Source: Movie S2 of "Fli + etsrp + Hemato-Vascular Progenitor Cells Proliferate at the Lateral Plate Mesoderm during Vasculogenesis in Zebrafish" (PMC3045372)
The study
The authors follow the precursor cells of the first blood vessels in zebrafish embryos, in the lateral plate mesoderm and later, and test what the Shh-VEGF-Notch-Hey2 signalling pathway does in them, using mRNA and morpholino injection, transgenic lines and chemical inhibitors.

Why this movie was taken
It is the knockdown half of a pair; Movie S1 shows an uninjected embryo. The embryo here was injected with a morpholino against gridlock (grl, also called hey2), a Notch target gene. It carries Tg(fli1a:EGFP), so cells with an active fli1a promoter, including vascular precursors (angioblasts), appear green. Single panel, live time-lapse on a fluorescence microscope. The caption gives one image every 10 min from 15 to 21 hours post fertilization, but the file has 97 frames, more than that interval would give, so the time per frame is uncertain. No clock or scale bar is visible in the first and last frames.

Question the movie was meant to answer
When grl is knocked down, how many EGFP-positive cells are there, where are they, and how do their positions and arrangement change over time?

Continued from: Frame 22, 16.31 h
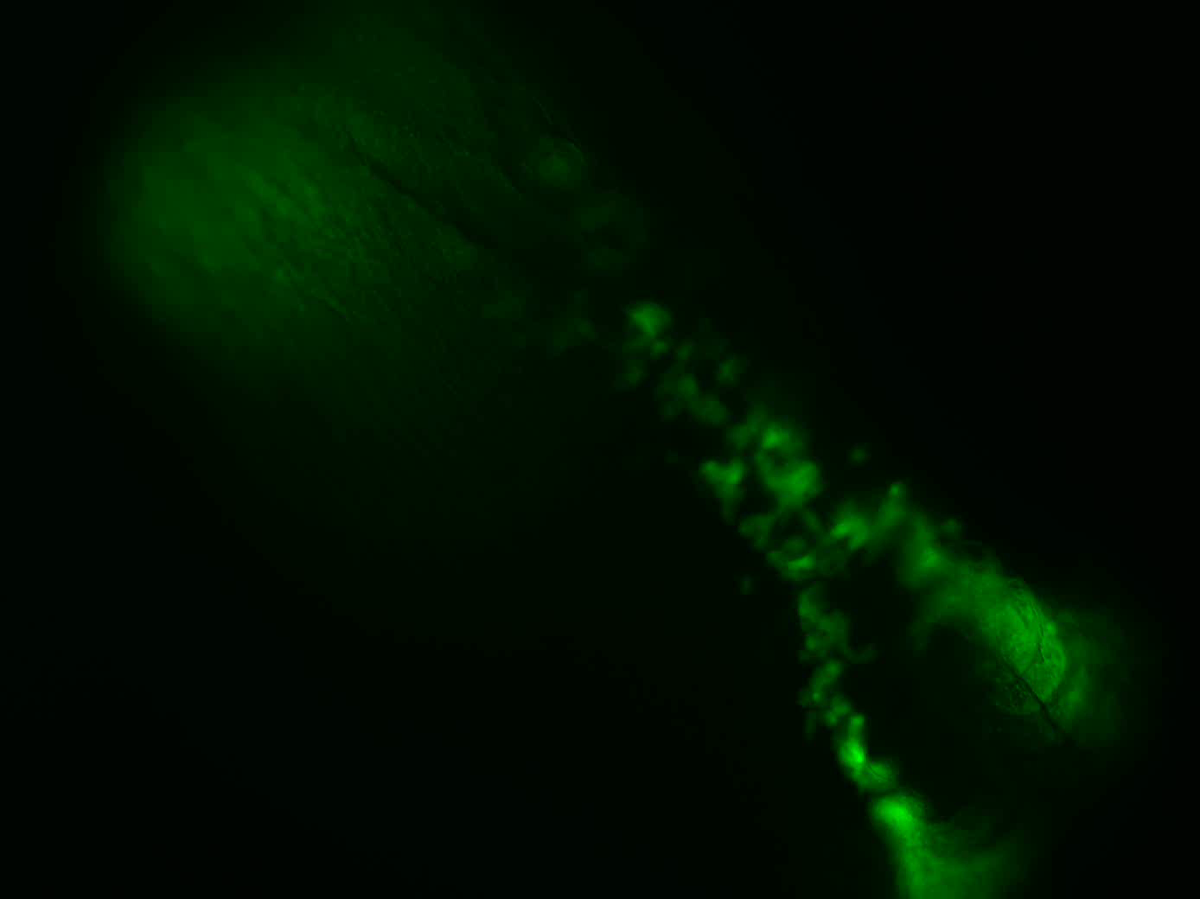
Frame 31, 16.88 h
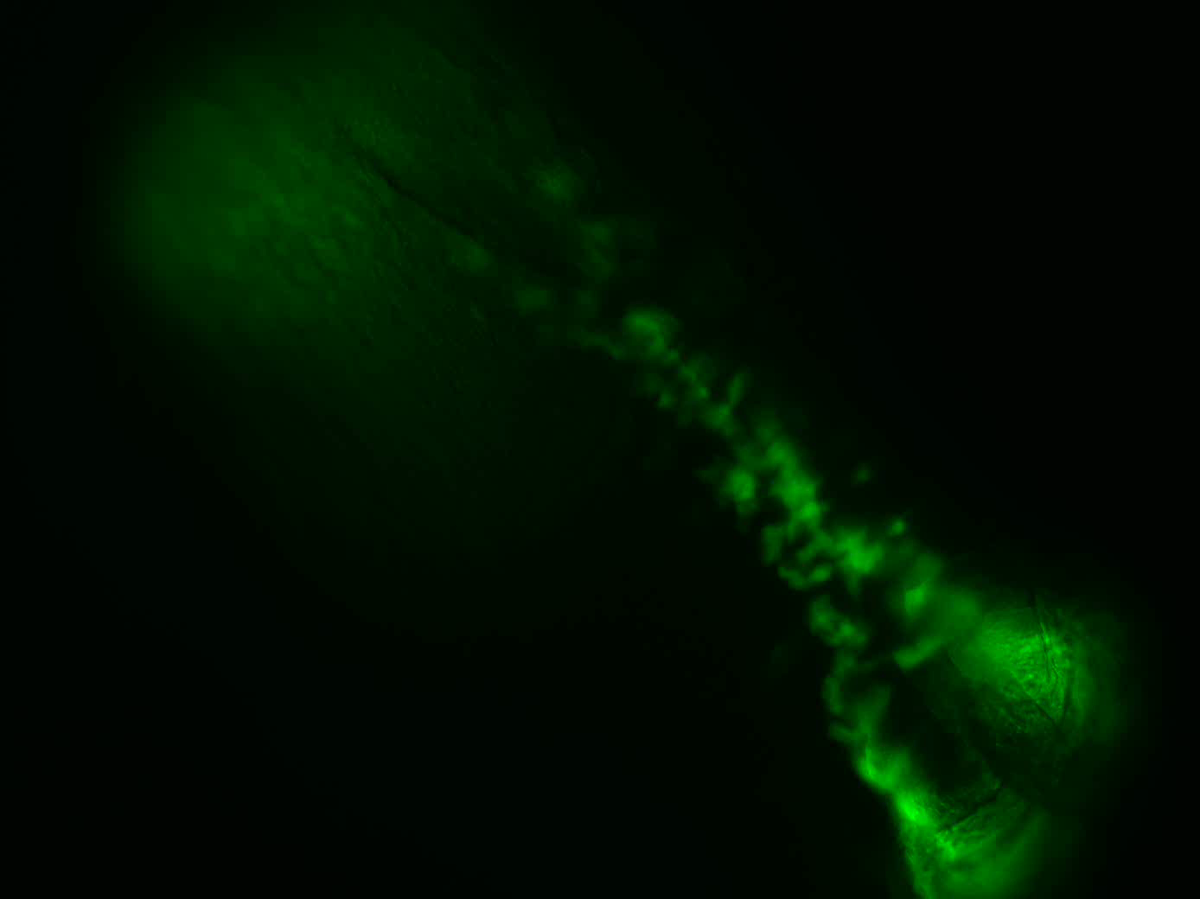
Angioblasts from the two sides now make contact farther along the axis, one step beyond the bridge that already joined the rows. The medial process on the opposite row extends while a projection grows from the edge row's bright cord, and by 16.50 h a thin strand spans the gap. It breaks by 16.62 h, but the edge-row projection persists and thickens, and by 16.88 h a fine, faint process from the other side again reaches or nearly reaches it. This looks like exploratory contact followed by cell bodies moving in, much as the first bridge formed, although who contributed which part is uncertain.

In the meeting zone, the loose network narrows into a more continuous cord as gaps close, probably through cell-cell adhesion and intercalation. On the cord's outer side, the knob on the edge row rounds off and separates by about 16.6 h as a new, bright round body, distinct from the fainter one released earlier. It may be a rounded, extruded or dying cell.

Toward the weak end, faint cells become clearer on both sides, and a short chain of them crosses between the two sides from about 16.7 h. Midline assembly thus continues in both directions despite the morpholino; rate and cell number still need the control.

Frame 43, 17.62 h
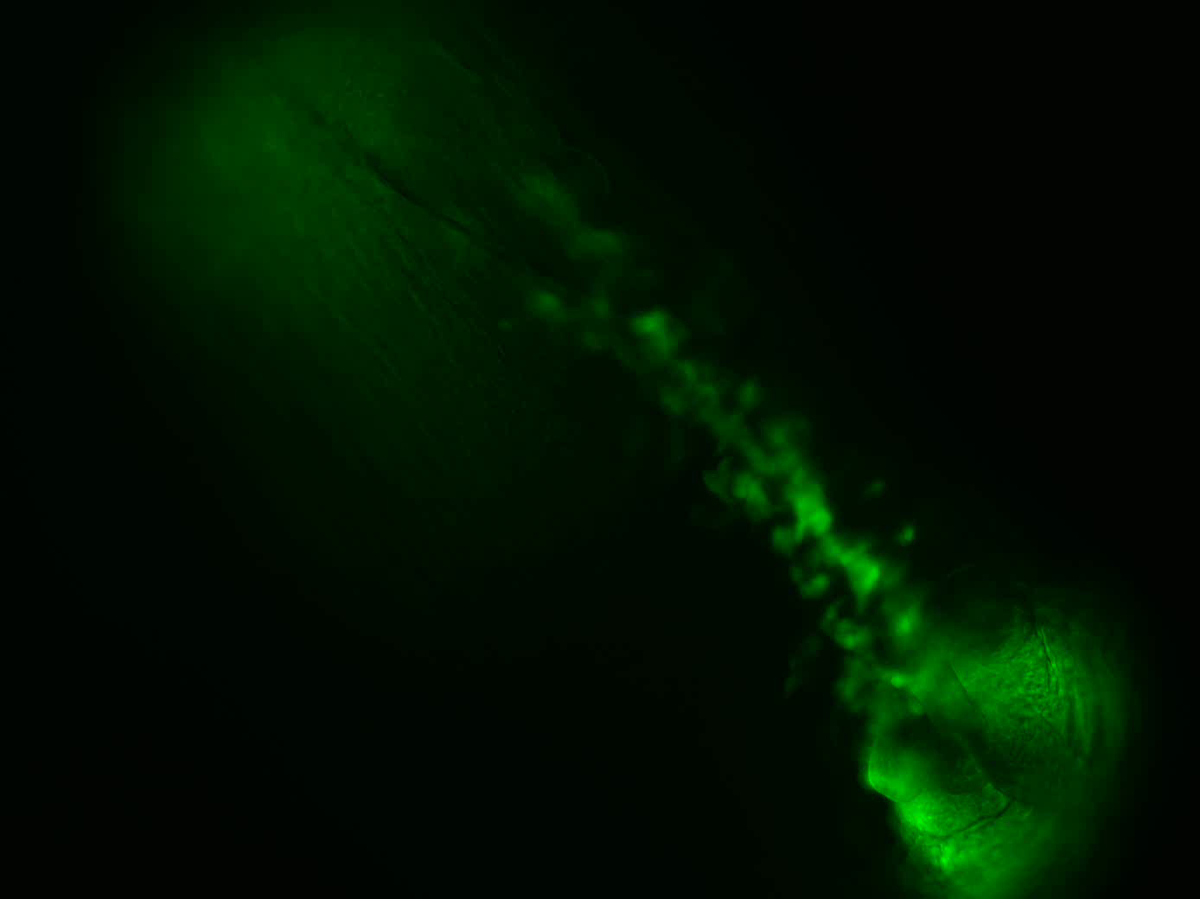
Angioblasts now close the second contact between the two sides, carrying midline assembly another step along the axis. The edge-row projection and the fine process opposite stay joined by a faint thread from about 16.9 h; it broadens into a clear arm by about 17.3 h, and cells of the opposite row shift medially. By 17.62 h the gap is filled, with a bright cell or clump at the junction. This contact holds, unlike the earlier strand, so cell bodies have probably moved in along the protrusions. The dark space beyond it is probably still tissue between unmerged cords, not a lumen.

In the meeting zone, angioblasts pack into a more continuous central cord, but several clusters on the opposite side still lie beside it, so incorporation is incomplete. At the weak end, cells on both sides brighten gradually and some join into short streaks, supporting rising fli1a activity, though focus may contribute.

The brighter, recently detached round body and the fainter, older one both remain lateral to the edge side and have not joined the midline. Grl depletion still permits convergence here; rate and cell number need the control.

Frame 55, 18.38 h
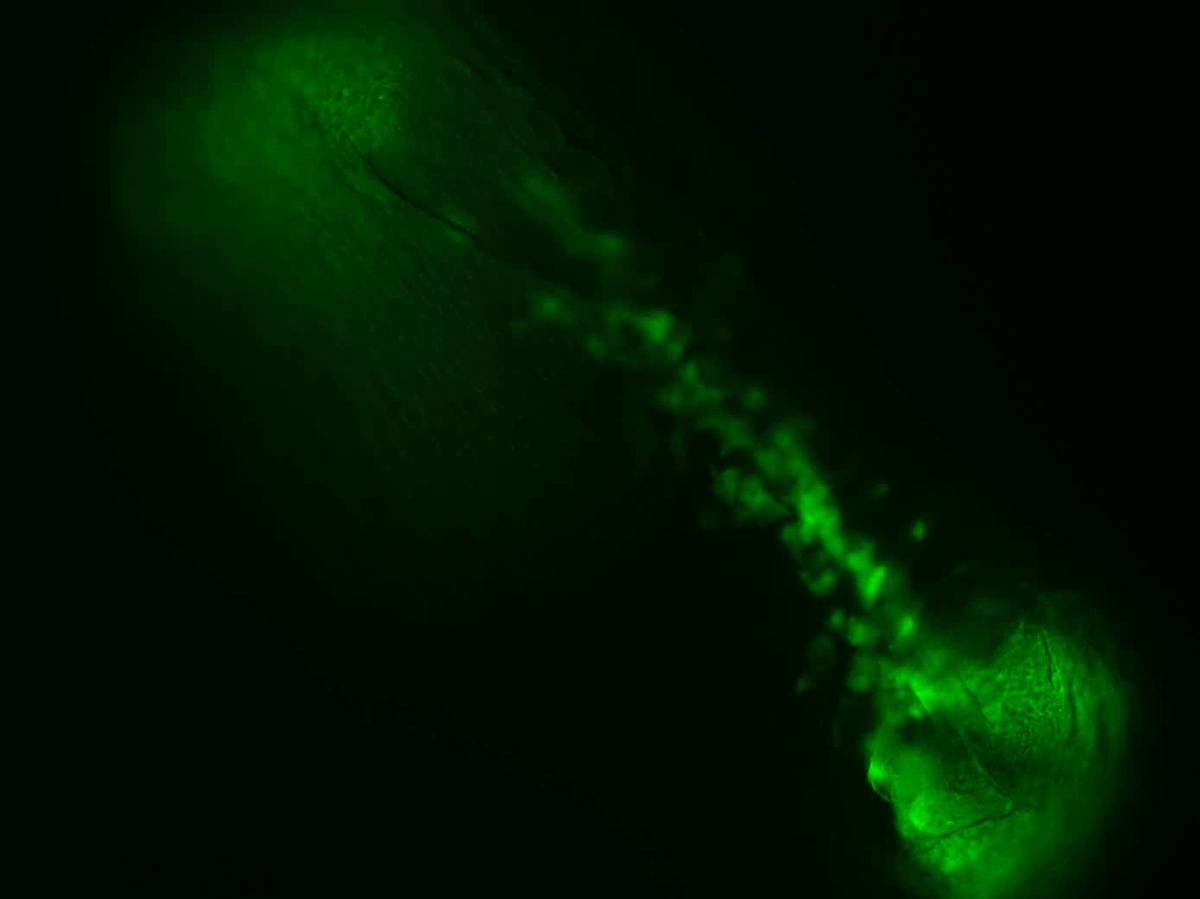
Angioblasts are now mostly consolidating rather than travelling: the medial advance has slowed and the two sides remain joined. In the meeting zone, the brightest cells stay packed in a central cord, and those nearest the second junction shorten into compact bodies, probably as adhesion replaces exploratory protrusion. No lumen is resolved.

Incorporation is still uneven. On the opposite side, several clusters stay beside the cord, and one curved cluster near the junction resolves into separate, rounder cells, so contacts there still rearrange. These could be late joiners or cells destined for the vein; in other work the most lateral angioblasts migrate later and preferentially become venous (PMC8863375), but fli1a:EGFP cannot distinguish these fates.

Toward the weak end, neighbouring cells link up around a small dark gap by about 18.3 h, forming a loose ring that extends the cord modestly. One cell layer around a gap is not evidence of a lumen. The round bodies remain lateral, one compact and bright and the other faint, so neither is visibly migrating in.

The second junction persists, but broad tissue fluorescence at the bright end makes my reading of the dark space as a gap between cords uncertain. Grl depletion permits assembly, while slowing could be normal.

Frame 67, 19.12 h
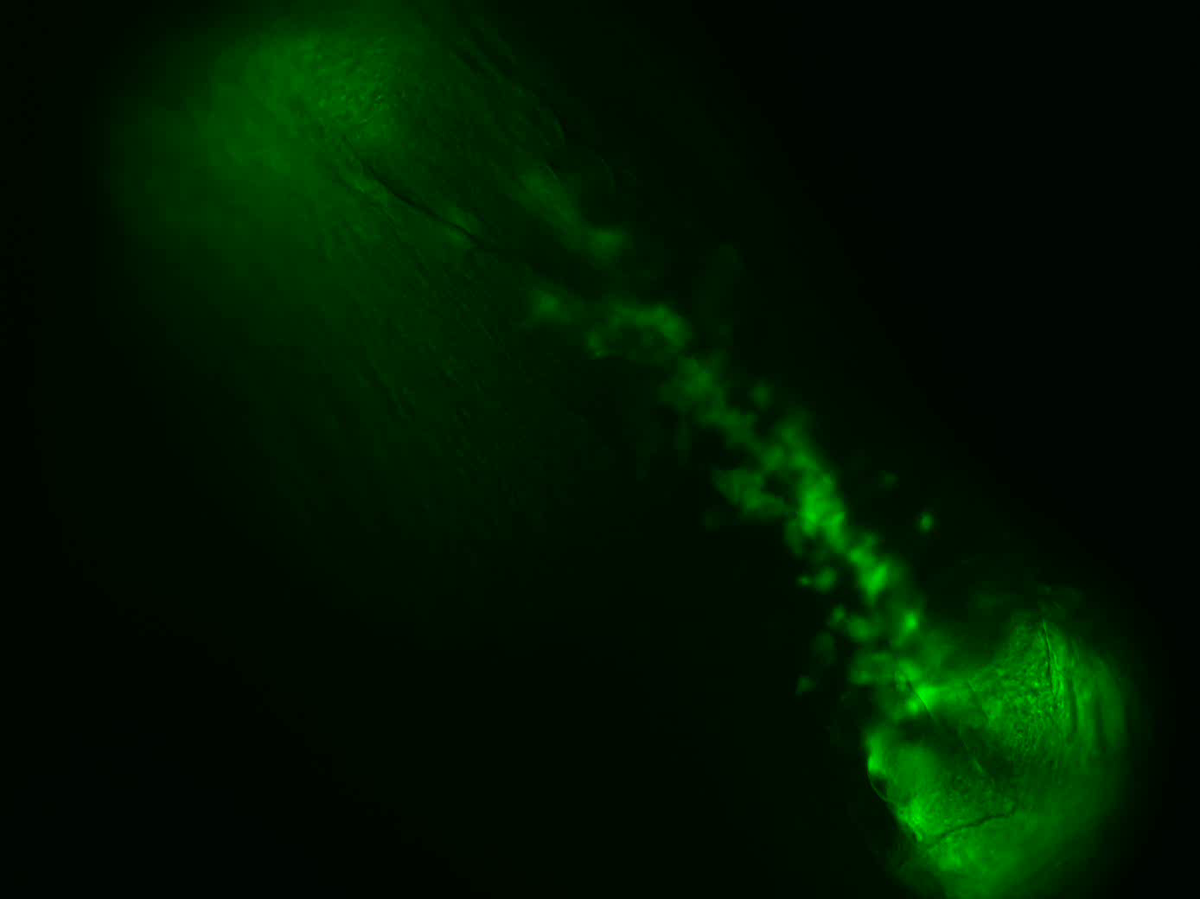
The angioblasts remain in a consolidation phase, rearranging contacts within an axial cord that barely changes position. The brightest central cells stay packed together, while a group beside them on the opposite side goes from distinct rounded cells to an irregular, more connected cluster. Adhesion has probably increased there, although blur could also hide boundaries. Nearer the second junction, a curved cluster compacts and a small cell or process appears on its lateral side late in the interval, so cells at the cord's margin are still motile.

Toward the weak end, the cells bordering the small dark gap shift within their ring: the bright clump on one side spreads along it into an arch, and the gap widens. This is probably a gap in a loose network, since lumen formation cannot be inferred here.

Both round bodies shift slightly away from the cord together, which suggests tissue movement rather than migration. Several clusters thus remain outside the cord under grl knockdown, but incomplete incorporation could also be normal at this stage.

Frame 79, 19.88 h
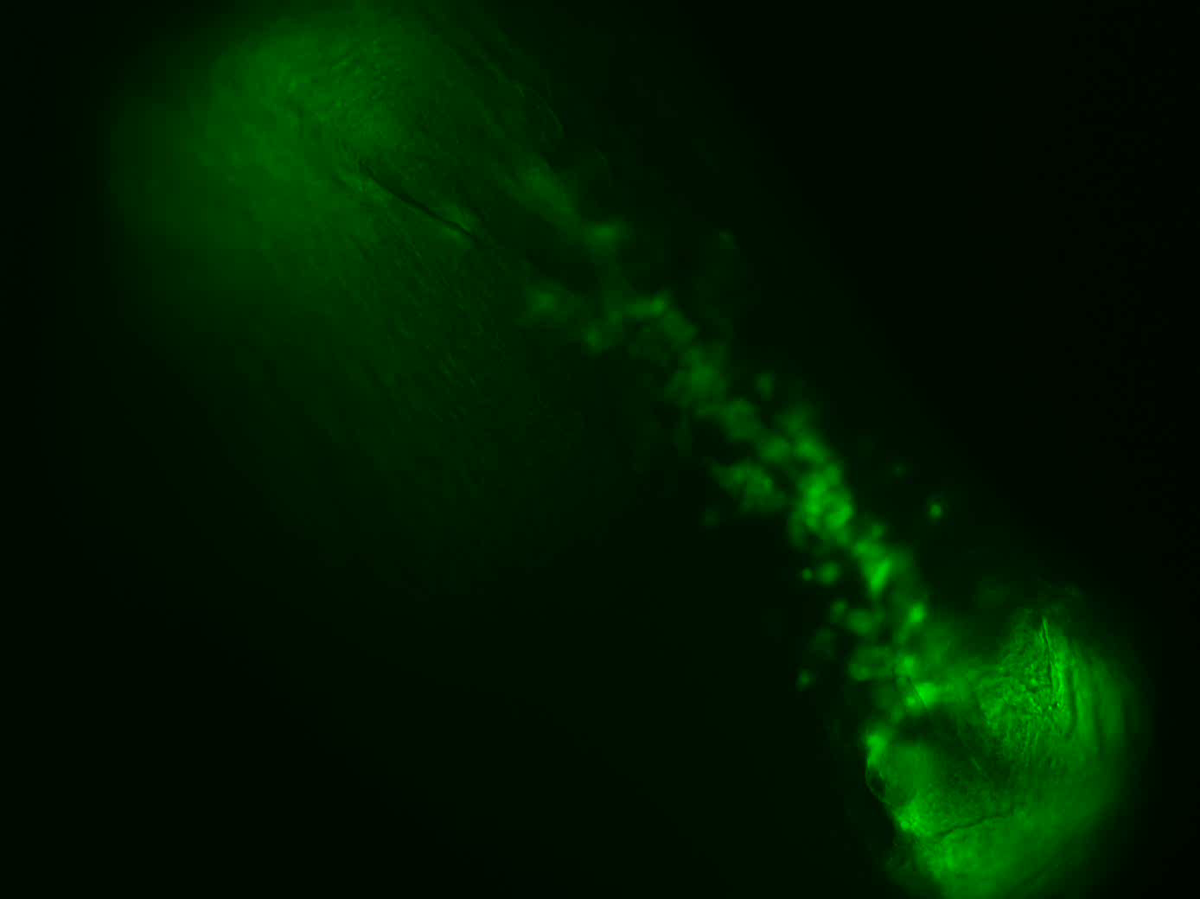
The angioblasts are holding their axial positions and mainly remodelling local contacts, so the system still looks like consolidation rather than another round of migration. The central cord and second junction stay in place, while several cells along the cord become easier to tell apart. They may be rounding up or loosening contacts, although sharper focus could contribute.

Toward the weak end, the arch flattens gradually into a more oblique chain and its dark space becomes less enclosed. That supports a transient gap in a motile network rather than a lumen.

On the opposite side, the irregular cluster remains attached beside the cord. Nearer the second junction, the small body at the margin becomes more distinct from its rounder neighbour, and the nearby cells remain outside the cord. Both round bodies move slightly farther from it together, again suggesting tissue movement.

Under grl knockdown, the cord thus persists but stays irregular, with uneven incorporation. Whether that reflects lost Grl or normal staging needs the control.

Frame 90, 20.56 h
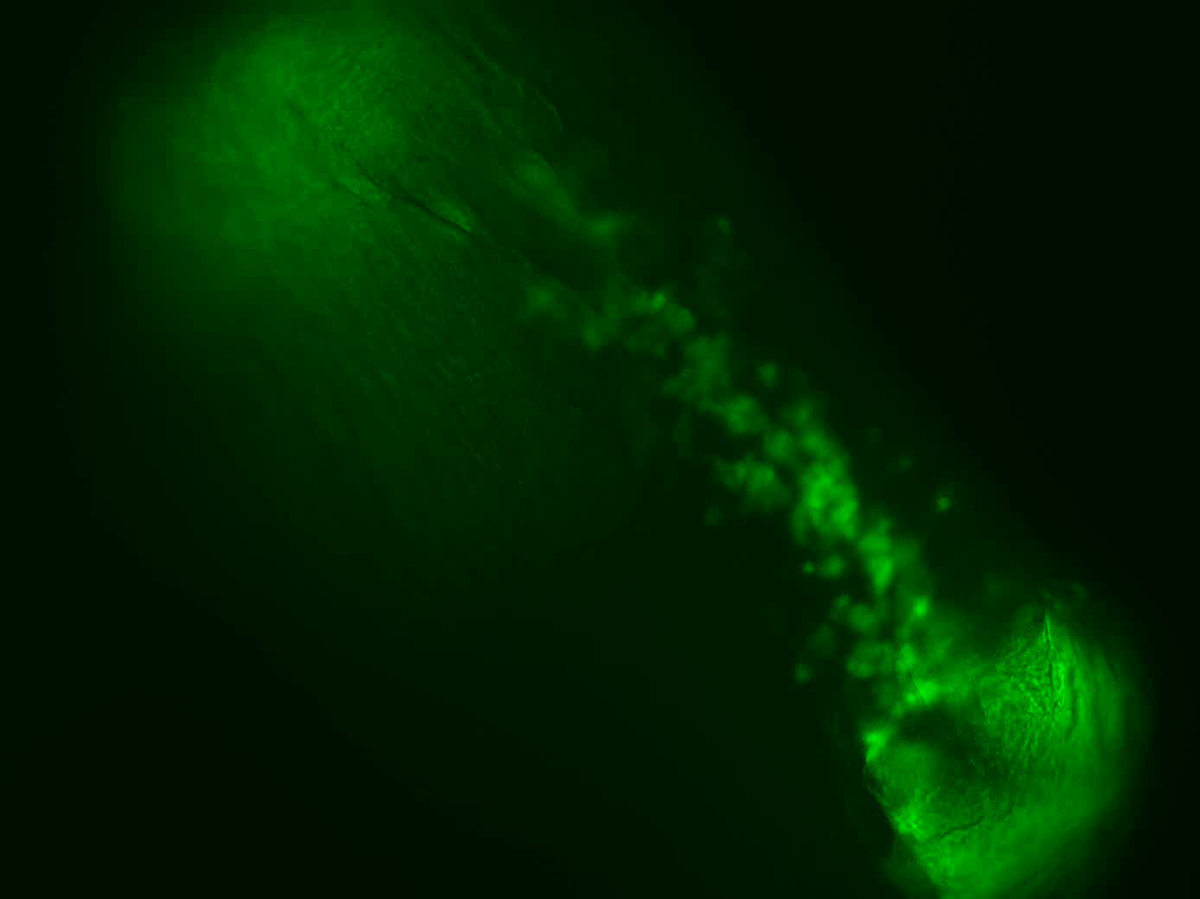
The angioblasts have nearly stopped changing position, so the grl-depleted cord is in a plateau: cells stay in contact along the axis, with only small shape changes at its edges. The second junction and bright central cord persist, and no group crosses into or leaves them.

Toward the weak end, the oblique chain now shows rounder cells with clearer boundaries, probably as contacts loosen locally, though focus may contribute. It has not become a smooth tube.

On the opposite side, the attached cluster and the separate cells near the second junction remain outside the cord. Within the attached cluster a small bright body stands out around 20.1 h and then fades, perhaps a cell rounding up or a dying fragment. The small marginal body stays close to its neighbour, without evident integration. The round bodies again drift slightly outward together, as in the tissue shift noted earlier.

Continued exclusion after migration has slowed makes these cells look less like imminent joiners. They could be vein precursors, non-vascular fli1a-positive cells or cells stalled by grl loss; the marker cannot tell which.

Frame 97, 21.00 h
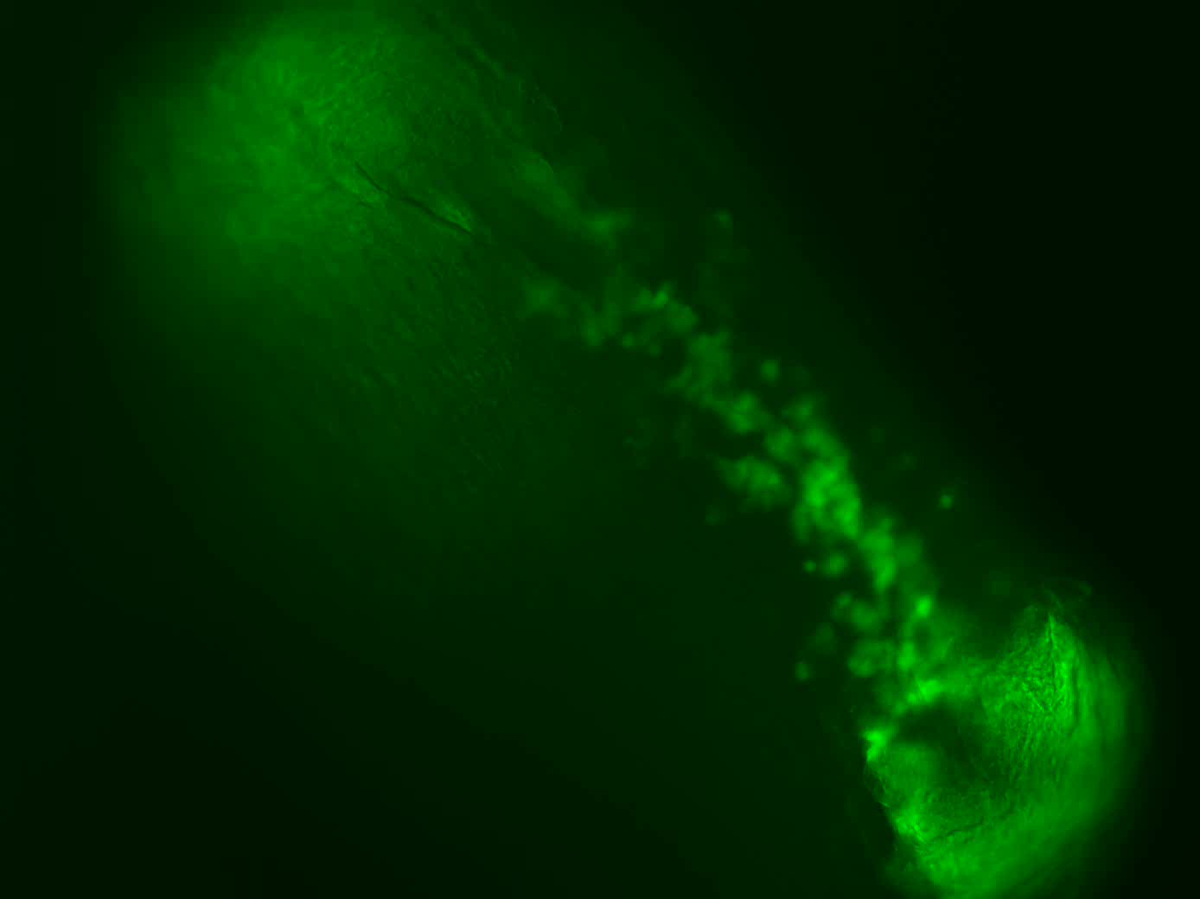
The angioblasts stay in the plateau, with no new arrivals, departures or bridges: the central cord and the second junction hold, and the weak-end chain keeps its layout. The cluster attached beside the cord looks slightly more compact, probably from contact remodelling, though blur could do the same. The marginal body and separate cells near the second junction remain outside. The brighter round body drifts a little farther out; its faint partner is barely visible against a brighter background, so its loss cannot be claimed.

Over the movie, the grl-depleted angioblasts went from two lateral rows to one joined but ragged axial population. Most displacement came before about 17.6 h, followed by consolidation. Grl is therefore not strictly required for medial migration or contact, assuming the knockdown worked. The uninjected embryo of Movie S1, already joined through its network at its first frame, ends with brighter, more continuous cords and keeps rearranging for longer, so the ragged, static cord here may be a grl effect. One embryo each, with unmatched stage and view, cannot exclude an embryo that had simply slowed. Crowding and defocus prevent a reliable cell count, and fli1a:EGFP does not report arterial or venous fate.

